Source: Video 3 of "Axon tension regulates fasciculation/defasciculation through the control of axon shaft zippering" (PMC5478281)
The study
The authors grow explants of olfactory epithelium from E13.5 Swiss mouse embryos on coverslips coated with poly-L-lysine and laminin. They film how the shafts of the outgrowing olfactory sensory axons interact, and study the forces at the junctions. They call a Y-shaped junction, where two axons or bundles come together into a shared adhered segment, a zipper; the meeting point is the vertex and the angle between the two separate branches is the zipper angle.

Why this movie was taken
It is one of several manipulations of single zippers, in which a glass micropipette drags an axon directly and is later lifted to release it. The pulling force is not measured. The images are greyscale, with no fluorescent marker described; no drug is mentioned. Single panel. The printed clock runs from 00:00 to 14:06, presumably min:s (the format is not stated). Scale bar 10 µm. The paper does not identify the other objects in the field.

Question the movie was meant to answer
How do the zipper angle and the vertex position respond when an axon is pulled with a micropipette, and after it is released?

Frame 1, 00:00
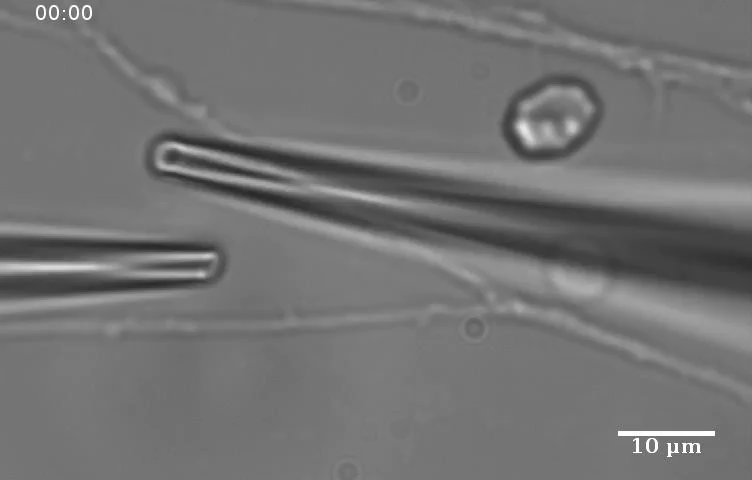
Two olfactory sensory axons, or thin bundles, have zippered together. The branches come from the left, meet at a vertex below the right-hand micropipette, and continue as one adhered shaft toward the lower right. In such cultures, axons are generally under tension, produced by actomyosin and growth cone pull and resisted by the cytoskeleton and substrate attachments. Adhesion molecules on the shafts favour contact, so zippering gains adhesion energy, while tension favours the shortest path and tends to pull the branches apart. A static vertex is expected where these balance, with friction or local attachments perhaps also holding it. Dragging one branch changes the direction, and probably the size, of its tension, so the experiment asks whether the vertex moves and the angle recovers after release.

The zipper now looks close to its unperturbed state. The upper branch passes under the right-hand pipette, and its visible parts on either side line up almost straight, so it is under tension but not noticeably deflected. It meets the nearly horizontal lower branch at an acute angle, roughly 30–45°. The second pipette lies between the branches, touching neither visibly. A separate bundle runs above; the rounded, refractile body nearby is unidentified, possibly a loose cell. One frame cannot show whether the vertex is stationary.

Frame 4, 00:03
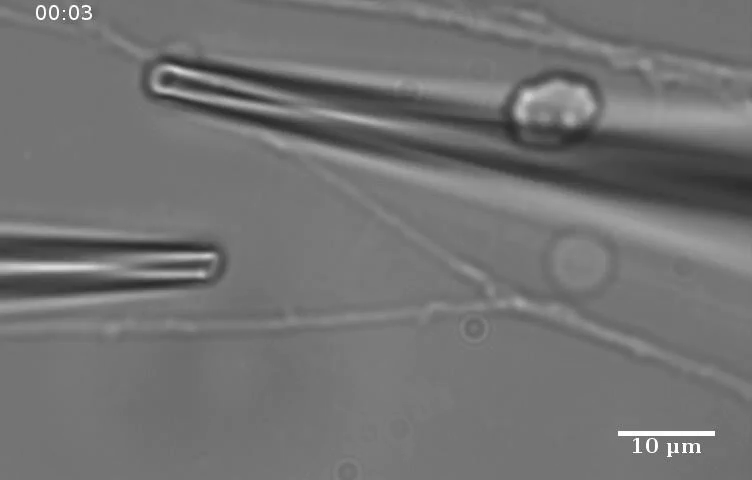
The upper axon is now being pulled sideways, and over these three seconds it responds mainly by shifting and straightening, without unzipping. The pipette tip sweeps about 8 µm away from the lower branch, but the axon moves only about 1–2 µm in the same direction, so most of the sweep probably brought the glass up to the shaft before it engaged. The shaft farther from the vertex moves too, and the bend beyond the tip looks shallower, suggesting that the pull is transmitted along a taut axon and takes up curvature there.

The vertex stays within about 1 µm of its starting place, and the lower branch and shared shaft barely change. The zipper angle seems to widen by only a few degrees, which is uncertain because the pipette hid much of the branch. The load may still be too small to peel the adhesion, or friction or local attachment may be delaying the vertex; three seconds cannot separate these.

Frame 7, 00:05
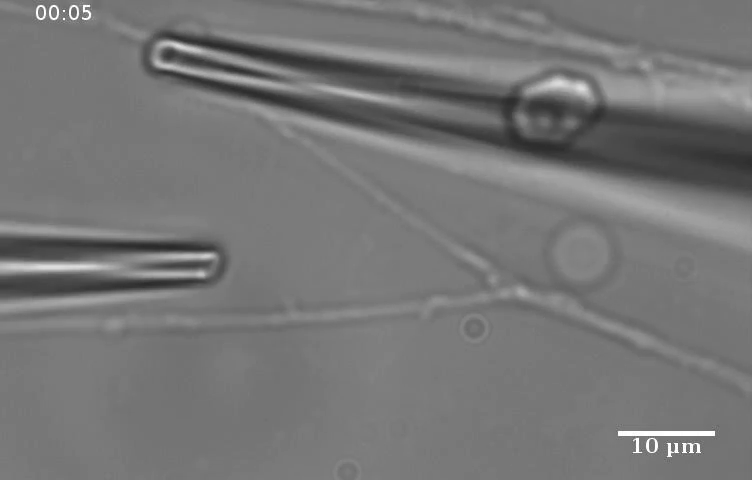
The pull now reaches past the vertex, and the whole zipper yields elastically rather than peeling apart. The pipette moves about 2.5 µm farther from the lower branch, and the upper axon follows by roughly 1.5–2 µm. The vertex is drawn about 1 µm the same way, and the lower branch and shared shaft near it bow with it by a little less. The stretches beside the vertex therefore cannot be firmly fixed to the laminin, which weakens my earlier suggestion that local attachment holds the vertex; anchorage is probably mostly farther away.

The zipper angle opens only slightly, by perhaps 3°, partly because the lower branch now tilts toward the pull. Small swellings on the lower branch and shared shaft move with the vertex, so most of its displacement is carried by the axons themselves. Its slight shift toward the shared shaft could be the first unzipping, but is too small to tell. Adhesion, perhaps with friction between the shafts, still holds the two together over these two seconds.

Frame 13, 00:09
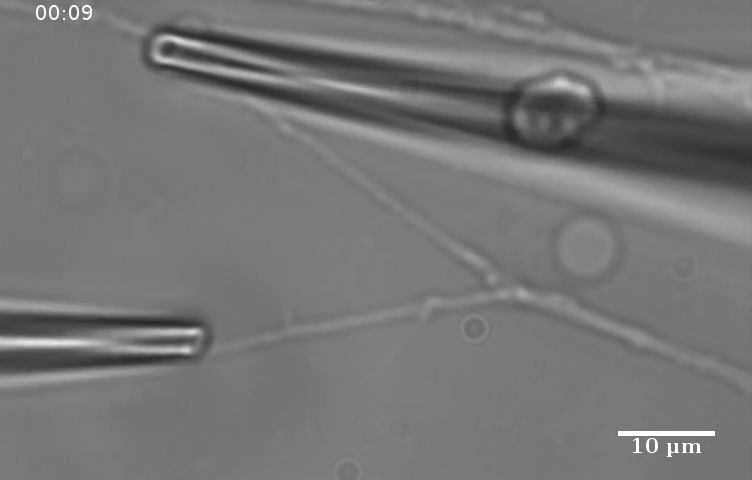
The lower branch is now being pulled too, so the two branches are drawn apart from opposite sides, yet the zipper still holds. For the first two seconds the upper axon stays deflected and the vertex does not creep, so the earlier pull has not started progressive peeling. The second pipette then sweeps about 8 µm away from the upper branch and catches the lower axon, which shifts about 3 µm near the glass and about 1 µm midway to the vertex. This branch loses its gentle curve and runs nearly straight to the junction, probably because the pull takes up its slack and raises its tension.

The vertex moves by no more than a few tenths of a micrometre, and the swellings beside it keep their places. The zipper angle widens by roughly 5° measured along the whole branch, but hardly at all close to the vertex. Adhesion, friction between the shafts, or simply the short time since loading could explain this lag.

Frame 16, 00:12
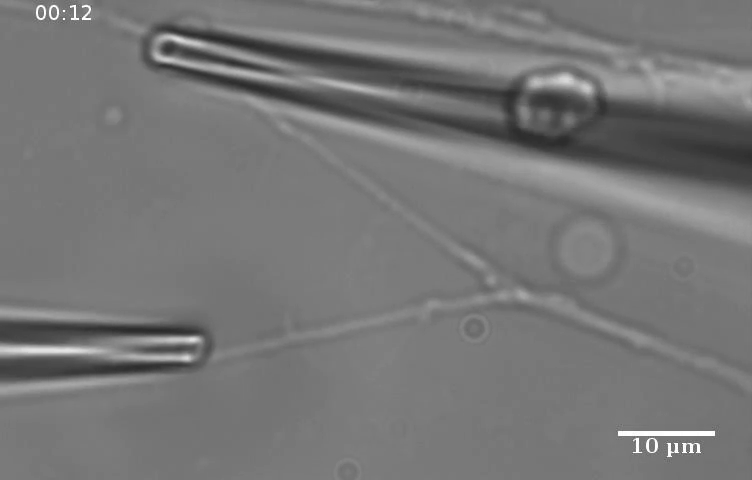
The lower branch is being stretched a little further, and the junction still resists: over three seconds of continued opposing load there is no detectable unzipping. The second pipette draws another 0.8 µm or so away from the upper branch, and the lower axon follows almost fully at the glass, but by only about 0.3 µm a third of the way to the vertex. It stays straight, as expected of a taut shaft pivoting about the junction. The upper axon keeps its deflection.

The zipper angle widens by only 1–2°, entirely from the lower branch tilting. The vertex shifts by at most 0.1–0.2 µm, close to measurement error, and the swellings on either side keep their spacing from it. The adhered segment has therefore not visibly shortened. Adhesion may still balance the added tension, or friction between the shafts may make peeling slower than this interval can show; holding the pull for longer would help distinguish them.

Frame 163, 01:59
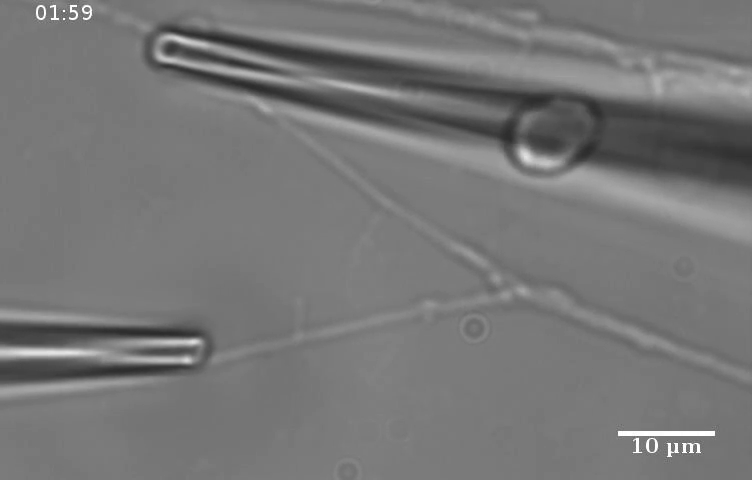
The zipper stays adhered through almost two minutes of sustained opposing pull, with at most a slow, limited unzipping. While the pipettes hold nearly still, the vertex creeps roughly 0.5 µm toward the shared shaft and the gap between the branches sharpens beside it. The overall zipper angle stays near 50°, within error, and the swelling on the lower branch hardly moves. Too little time under load therefore no longer explains the resistance well. More likely, adhesion nearly balances the altered branch tensions, although strong friction between the shafts or relaxation of the pulled axons could also limit peeling.

The axons remain active or are still adjusting under load. A swelling on the upper axon moves about 2 µm toward its pipette, by transport or local stretching, and the far part of the shared shaft straightens slightly. A thin side process about 4 µm long, probably a filopodium, becomes clearer on the lower branch without contacting the upper one.

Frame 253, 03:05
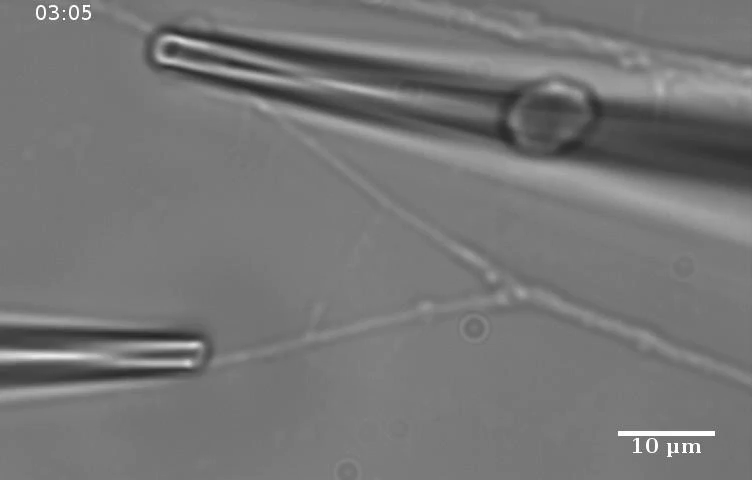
The zipper now sits at a near-standstill under the opposing pull: over another 66 seconds the vertex shifts by no more than about 0.2 µm and the angle stays near 50°. The slow creep I suggested earlier has not continued measurably, so it was probably limited adjustment rather than progressive peeling. A new balance between adhesion and branch tension fits, though a junction stalled by friction between the shafts would look the same until release.

The axons themselves remain active. The probable filopodium on the lower branch tilts, and its base drifts gradually about 1.5 µm toward the vertex, while the swelling nearer the junction shifts about 0.4 µm the opposite way. Uniform stretching or sliding of the shaft would not bring these together, so local membrane or actin remodelling, or transport of the swelling, is more likely. The swelling on the upper branch beside the vertex also moves about 0.5 µm outward, and the shared shaft's outline smooths near the junction, both without unzipping it.

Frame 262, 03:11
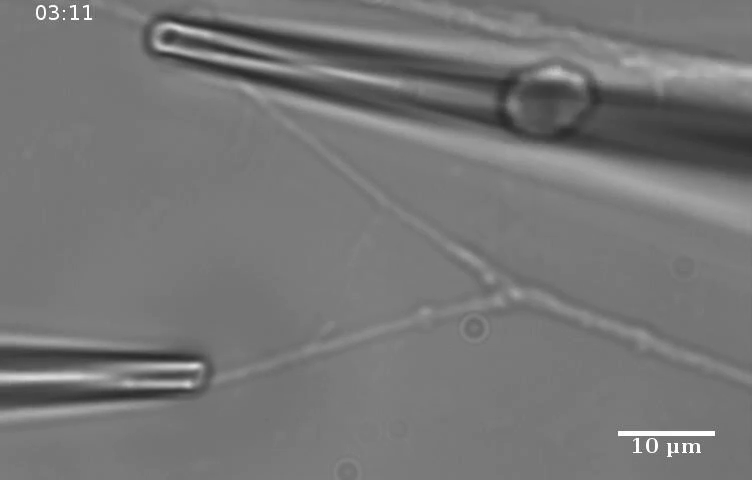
The axons are being pulled apart harder from both sides, and the whole junction shifts without detectable peeling. The second pipette first drags the lower branch about 2 µm farther from the upper one in roughly three seconds. About a second later, the first pipette pulls the upper branch the other way by about 1 µm. Both branches pivot and the zipper angle opens from about 50° to 55°.

The vertex dips slightly with the first pull and recovers with the second, ending about 0.4 µm nearer the branches. Unzipping would have moved it toward the shared shaft. A swelling on the shared shaft moves a similar distance the same way, so the adhered axons are probably stretched or drawn lengthwise as a unit. The earlier standstill was therefore not a rigidly fixed vertex. Adhesion, or friction between the shafts, withstands this rapid load, but seconds are too short to show slow peeling.

The probable filopodium folds toward the junction by far more than its branch tilts, perhaps through drag or its own movement.

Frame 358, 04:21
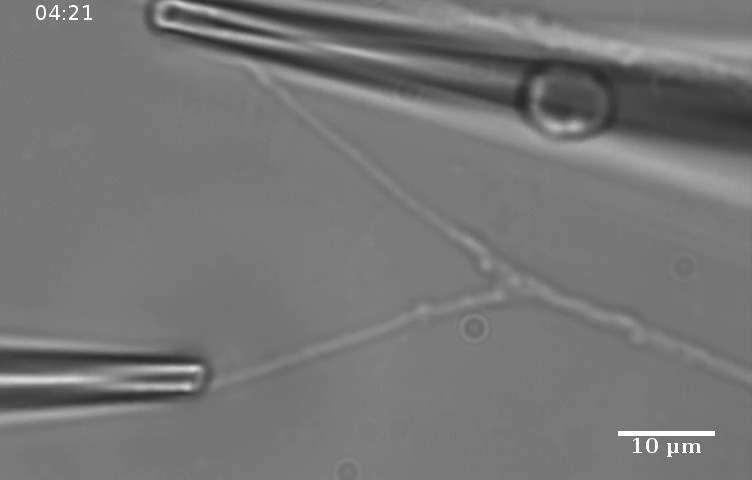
The zipper takes another increase in load and, over the next minute, begins to open slowly inside its junction. The first pipette finishes its pull by about 03:14; the upper branch follows within a few seconds and then creeps on, shifting about 2 µm in all. The angle widens by roughly 3°, to just over 55°, and the vertex with the nearby shared shaft moves about 1 µm toward the pulled side.

From about 03:50 the adhered shaft broadens just beyond the bright bead at the old vertex. Its width 1 µm past the bead rises from 2.8 to about 3.6 µm, and the two axons now seem to merge 1–2 µm farther along. The bead is left between them like a small bridge. This is probably the first, limited peeling, delayed behind the load, as friction or slow bond rupture would produce; separation of strands within a bundle could look similar. Farther along, the shared shaft keeps its width.

The probable filopodium on the lower branch is no longer visible, probably retracted or folded against the shaft. The swelling on the shared shaft becomes more prominent and drifts about 0.5–0.8 µm toward the vertex.

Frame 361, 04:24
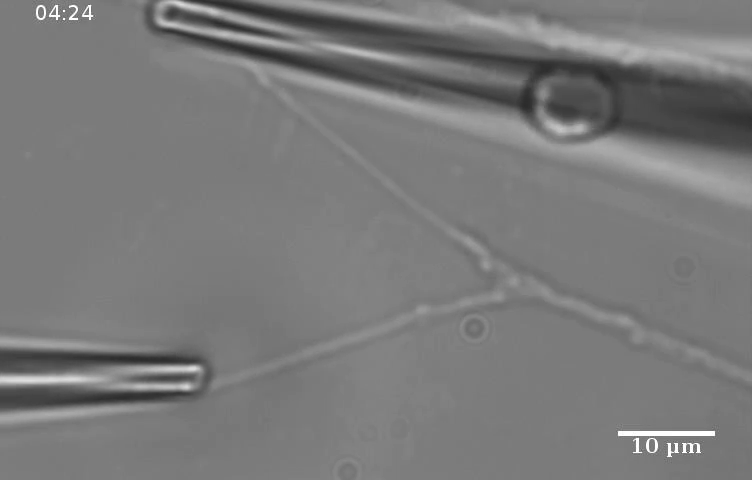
The zipper holds its load and shows no measurable change over these three seconds. Both pipettes stay put, and the branches remain straight and taut between the glass and the junction. The vertex, the zipper angle (just over 55°) and the swellings on the branches and shared shaft keep their places to within about 0.1–0.2 µm. The slow opening inside the junction does not advance visibly, as expected if it takes tens of seconds rather than seconds. The upper branch looks slightly thinner and crisper, which a small focus change would explain, so it is not evidence of stretching.

Only the rounded body near the upper pipette moves, jiggling and ending about 0.5 µm away without any matching movement of the axons. It is therefore probably loosely held, as suspected at the start, and does not appear to load the zipper.

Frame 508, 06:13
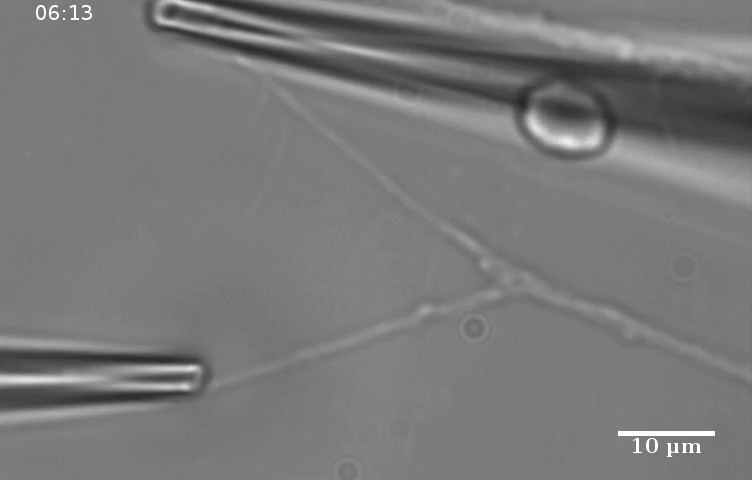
The zipper keeps its angle under load for nearly two more minutes, but its junction goes on opening slowly from within. With both pipettes still, the angle stays just over 55°. The shaft 1 µm beyond the bright bead at the old vertex broadens to about 4 µm by 05:14, and a small darker gap now appears between the two axons. They merge about 2 µm past the bead, which remains as a bridge near the crotch. The adhered segment has thus probably shortened by 1–2 µm in all, mostly by 05:14, after which the opening stalls. Peeling therefore lags the load, as friction or slow bond rupture would cause, and then approaches a new balance or a stalled state.

The bead and the swelling on the shared shaft both drift about 0.8–1 µm toward the branches, so the adhered axons probably move lengthwise together, although the swelling also changes shape. The lower branch's swelling moves only about 0.3 µm the opposite way, perhaps by local transport or stretching.

A thin, faint process becomes clearer beside the upper axon near its pipette, reaching about 10 µm into the space between the branches. It is probably a filopodium, or a membrane strand drawn out by the pull, and it does not visibly contact the lower branch.

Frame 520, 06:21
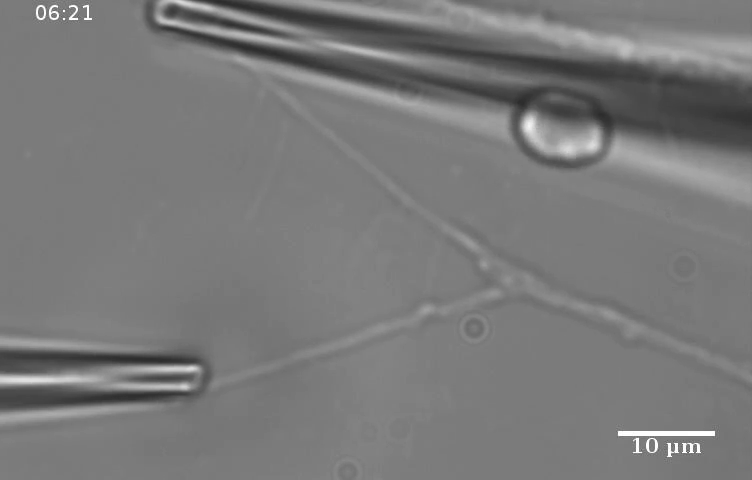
The zipper keeps its loaded balance and does not measurably change over these eight seconds. With both pipettes still, the vertex and the swellings on the branches and shared shaft stay in place to within about 0.2–0.3 µm, and the angle remains just over 55°. The branches stay straight, so they are probably still taut and the junction is still sustaining the opposing pull. So short an extension of the plateau cannot separate an adhesion–tension balance from a junction stalled by friction.

The faint process beside the upper axon also stays put, neither clearly growing nor retracting, and still does not visibly reach the lower branch.

Only the rounded body beside the upper pipette moves, drifting about 1 µm toward the zipper while its refractile pattern shifts, as if it were rocking or rolling. The axons show no matching movement, which supports the earlier view that it is loosely held and does not load the junction.

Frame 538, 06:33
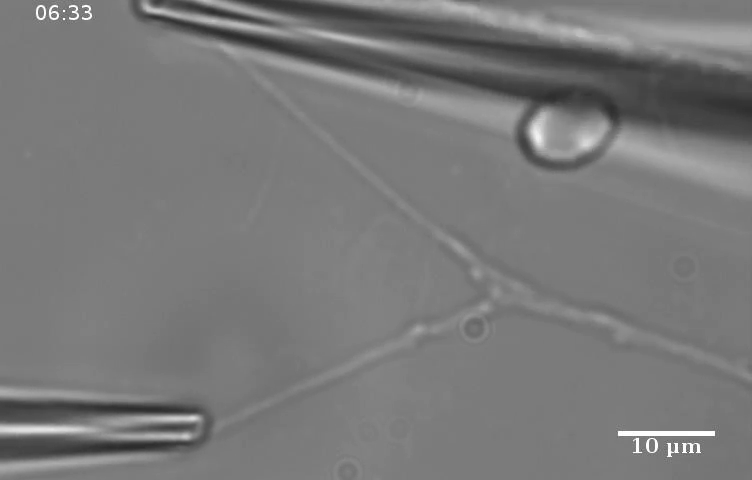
The zipper takes its largest angle increase so far, and the gap inside its junction is pulled wider. The second pipette first backs off about 2.5 µm toward the upper branch, and the lower axon near the glass follows partway and curves, as expected if its tension partly drops. The pipette then reverses, and by about 06:26 it has dragged this branch roughly 5 µm beyond its former position, straightening it again. In the last second or so, the first pipette begins to draw the upper branch outward.

The zipper angle opens from about 57° to 65°, mostly through tilting of the lower branch, and the flanking swellings separate by about 1 µm. The bead at the old vertex is carried nearly 2 µm, mainly toward the second pipette, with the swelling on the shared shaft moving roughly along with it, so much of the displacement is movement of the whole zipper. The two axons nevertheless now appear as separate edges for about 3 µm beyond the bead, which bridges them near the crotch. Adhesion beyond that point withstands this rapid load.

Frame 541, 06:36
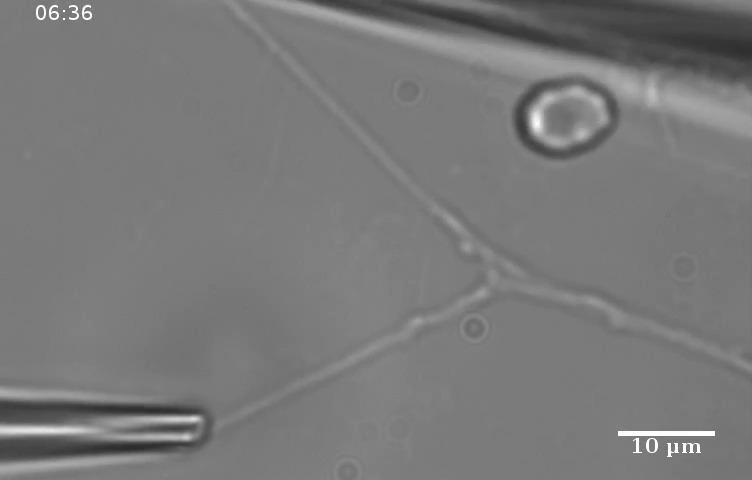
The zipper parts further at its junction as a stronger pull on the upper branch opens the small gap already present between the axons. Mostly within two seconds, the first pipette draws this branch steeply outward, and the overall angle opens from about 65° to 72°.

The narrow triangular gap becomes distinct just inside the old junction. The upper axon now rejoins the lower one about 3–3.5 µm farther along the shared shaft, while a short bridge, at the site of the former vertex bead, still links them near the old crotch. Peeling is therefore probably patchy, leaving an adhesive or membrane tether, although part of the gap may be strands of a bundle pulled apart. The swelling on the upper branch moves nearly 3 µm outward, but that on the shared shaft only about 1.7–2 µm, so whole-zipper displacement cannot explain everything.

Adhesion still holds beyond the gap, which does not clearly grow in the last second. A separate thin process is sharply bent, probably snagged by the pipette.

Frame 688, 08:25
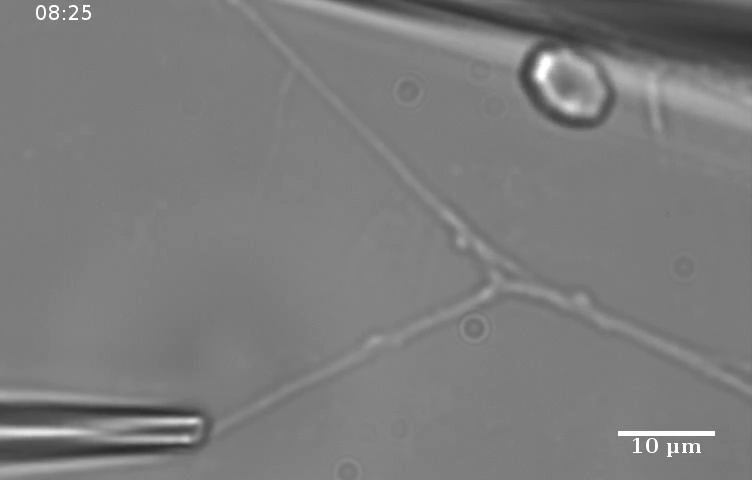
The zipper holds this strongest load for nearly two minutes; the far end of the parted stretch does not advance, but the bridge left at the old crotch gives way slowly. The angle stays at about 72°, and the old vertex site drifts only about 0.6 µm along with the shared shaft. The gap does not extend measurably along that shaft. The bridge is a continuous link until about 07:40, then thins and is barely detectable by 08:25, so this adhesive or membrane tether is probably failing under sustained pull. The parting was therefore mainly a rapid response followed by a slow local rupture rather than steady peeling, although friction could still be stalling the main junction.

The axons keep changing around it. The far part of the shared shaft swings gradually by about 2 µm toward the second pipette's side, probably as an attachment beyond the view yields or that distal stretch moves. The lower branch's swelling travels about 4 µm away from the vertex, mostly after 07:30. The shared shaft's swelling moves about 1 µm toward the vertex, and the upper one a little outward. Slow stretching could explain the small shifts, but the large one is more likely transport.

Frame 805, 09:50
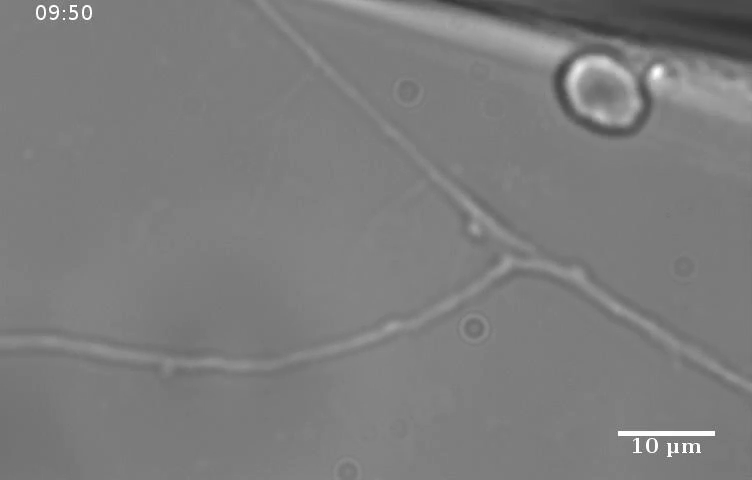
Release of the lower branch now lowers its tension, and the zipper recoils without visibly re-zippering yet. Before release, the strong load holds until about 09:34. By about 09:00 the bridge at the old crotch has parted, leaving a short stub on the lower axon, so the axons now meet about 3–3.5 µm farther along than the old vertex. The old vertex site meanwhile creeps about 0.6 µm toward the upper branch's side.

At 09:35 the second pipette jabs roughly 4.5 µm toward the junction, widening the angle by about 3°, then draws back and is gone by 09:38. The lower axon springs back, first with a sharp bend and then, within about ten seconds, as a long, shallow curve, so it is probably slack, perhaps after stretching, or still dragging on the substrate. The upper branch stays straight and held, and the junction shifts nearly 2 µm toward that side. Measured across the whole visible branch, the angle falls to about 50°, but near the junction it remains around 65–70°.

The open crotch persists. Adhesion should now be favoured, so this lag suggests friction or too little time. The shared shaft's swelling drifted about 1.5–2 µm toward the vertex before release, so that drift reflects remodelling or transport rather than recoil.

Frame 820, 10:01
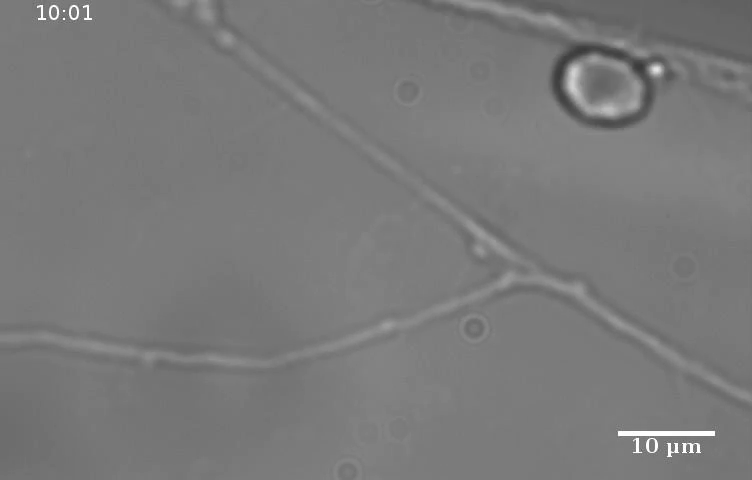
Release of the upper branch now unloads the other side of the zipper, which springs part of the way back without visibly re-zippering. As its pipette lifts away, this axon swings about 4–5 µm toward the lower branch near where it was held, yet remains straight. Most of the recoil occurs within three seconds and it slows by about 09:56, as expected of stretched, elastic axons still carrying tension.

The old vertex site drops about 1.6 µm toward the lower branch, and the swelling on the shared shaft moves almost equally, keeping its distance. The junction has therefore moved with the axons rather than advanced along them. The angle falls from about 65–70° to 58° near the junction, or from 51° to 44° across the whole branches.

The parted crotch narrows but stays open. The lower axon's distal swelling jumps about 2 µm away from the vertex, probably as the slackened shaft shortens, while a persistent bend nearby suggests substrate attachment. Adhesion may now advance slowly against friction.

